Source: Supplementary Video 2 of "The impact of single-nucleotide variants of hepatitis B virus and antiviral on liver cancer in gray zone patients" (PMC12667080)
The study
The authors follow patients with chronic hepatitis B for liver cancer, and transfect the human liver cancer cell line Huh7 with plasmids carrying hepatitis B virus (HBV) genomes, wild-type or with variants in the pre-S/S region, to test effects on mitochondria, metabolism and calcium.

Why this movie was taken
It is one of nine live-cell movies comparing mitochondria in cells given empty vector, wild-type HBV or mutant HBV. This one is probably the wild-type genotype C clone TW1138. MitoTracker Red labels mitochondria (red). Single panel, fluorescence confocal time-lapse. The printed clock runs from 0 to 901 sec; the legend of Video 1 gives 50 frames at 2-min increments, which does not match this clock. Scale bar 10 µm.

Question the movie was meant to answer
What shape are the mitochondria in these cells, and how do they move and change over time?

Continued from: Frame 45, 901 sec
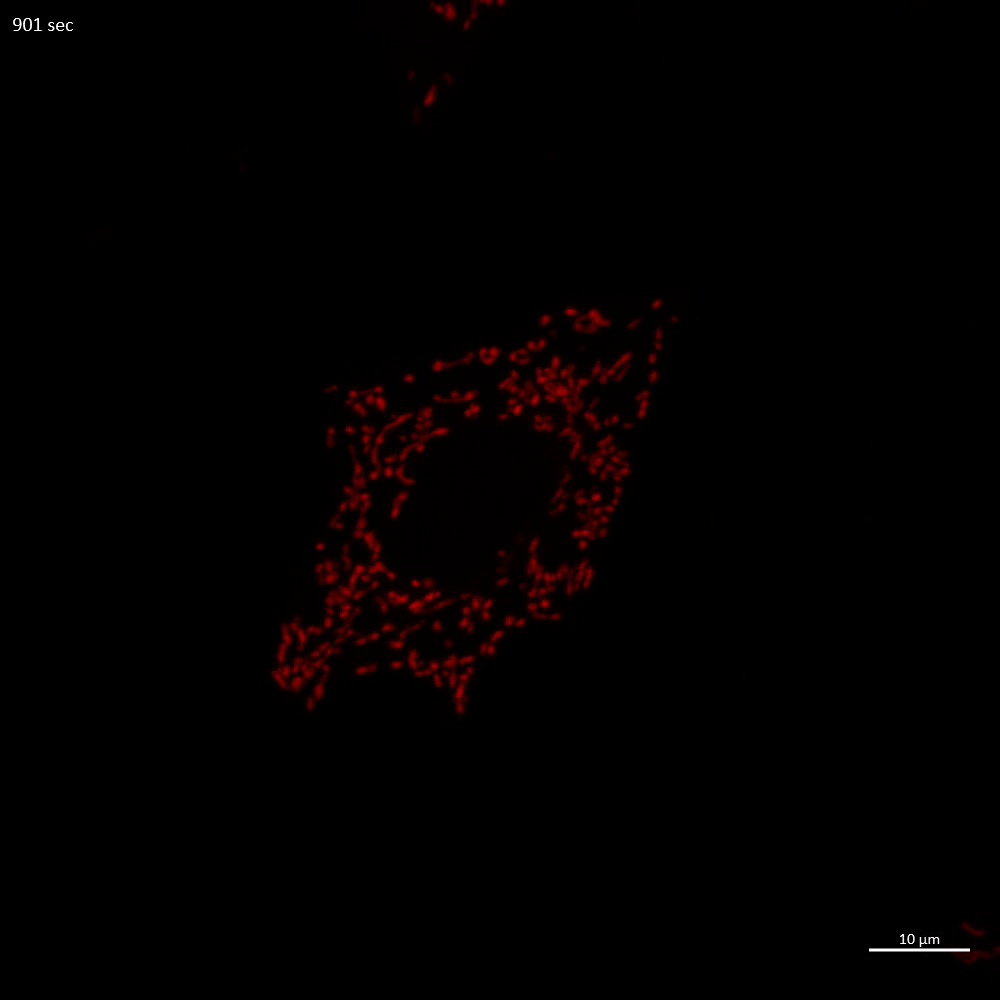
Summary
Mitochondrial shape reflects the balance between mitofusin/OPA1 fusion and Drp1 fission, while motors and tethers set position. In this Huh7 cell, MitoTracker Red shows mostly separate rods and dots. Their median length is about 2 µm at 0 sec and unchanged at 901 sec. Peripheral mitochondria kept moving and changing shape. A marginal clump opened into a thread about 5 µm long by 251 sec, touched its neighbour at 301–351 sec, lay beside it by 401 sec, folded into loops by 551 sec and opened again by 601 sec. A second marginal tubule, about 7 µm long at 201 sec, kinked and came apart between 301 and 351 sec. At the crowded tip, mitochondria outlined a concave border by 501 sec, moved about 3 µm into one corner by 551 sec, retreated by 750 sec and partly returned by 901 sec. At the opposite end they lined up in a file about 11 µm long. Microtubule transport and changes in cell shape could both contribute. Mitochondria beside the nucleus moved least, though curved tubules up to about 8 µm long took shape near it after 700 sec. The signal fell only about 10 percent, giving no sign of widespread depolarization, although some MitoTracker Red dyes stay in mitochondria after potential falls.

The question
The mitochondria are mainly short, separate rods and dots, with a minority of tubules, threads and ring-like forms, some curled from the start. They are mobile at the periphery and quieter beside the nucleus, and they fold, unfold and realign without lengthening as a population. The movie answers shape and slow movement fairly clearly, but only partly answers how they change: images 50 sec apart in one optical section cannot confirm individual fission or fusion events, or rates. In the companion movie that is presumably the empty vector, mitochondria measured the same way include longer connected threads: the longest connected structures reach about 17–24 µm, against about 9–11 µm here. That direction agrees with published fragmentation in Huh7 cells expressing HBV (PMC3855539, PMC11092329). It is one field of each, differing in brightness and crowding, with the plasmids inferred and viral expression unmarked, so it does not establish an HBV effect.

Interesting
First, a short rod stays beside the nucleus from 0 to 901 sec, shifting about 1 µm in all. I am confident it is held locally, but not by what: ER, cytoskeleton or the nuclear envelope are possible. Co-imaging these structures, then disrupting each, would test this.

Second, mitochondria enter, leave and partly re-enter one corner between 551 and 901 sec. The excursions are clear, but the cause is uncertain: protrusion and retraction, or motor transport. Membrane, actin and microtubule markers, with brief nocodazole or myosin inhibition, could separate them.

Third, a kinked marginal tubule separates between 301 and 351 sec, while long tubules assemble near the nucleus by 800 sec. These are the best candidates for fission and fusion here, though leaving the focal plane or rods lining up could mimic them. I am fairly sure of the shapes, but not of their cause. Fast three-dimensional imaging with Drp1 and a matrix photoactivation reporter would show whether contents are shared or cut; reduced-light controls would test whether the dye and laser drive the remodelling.

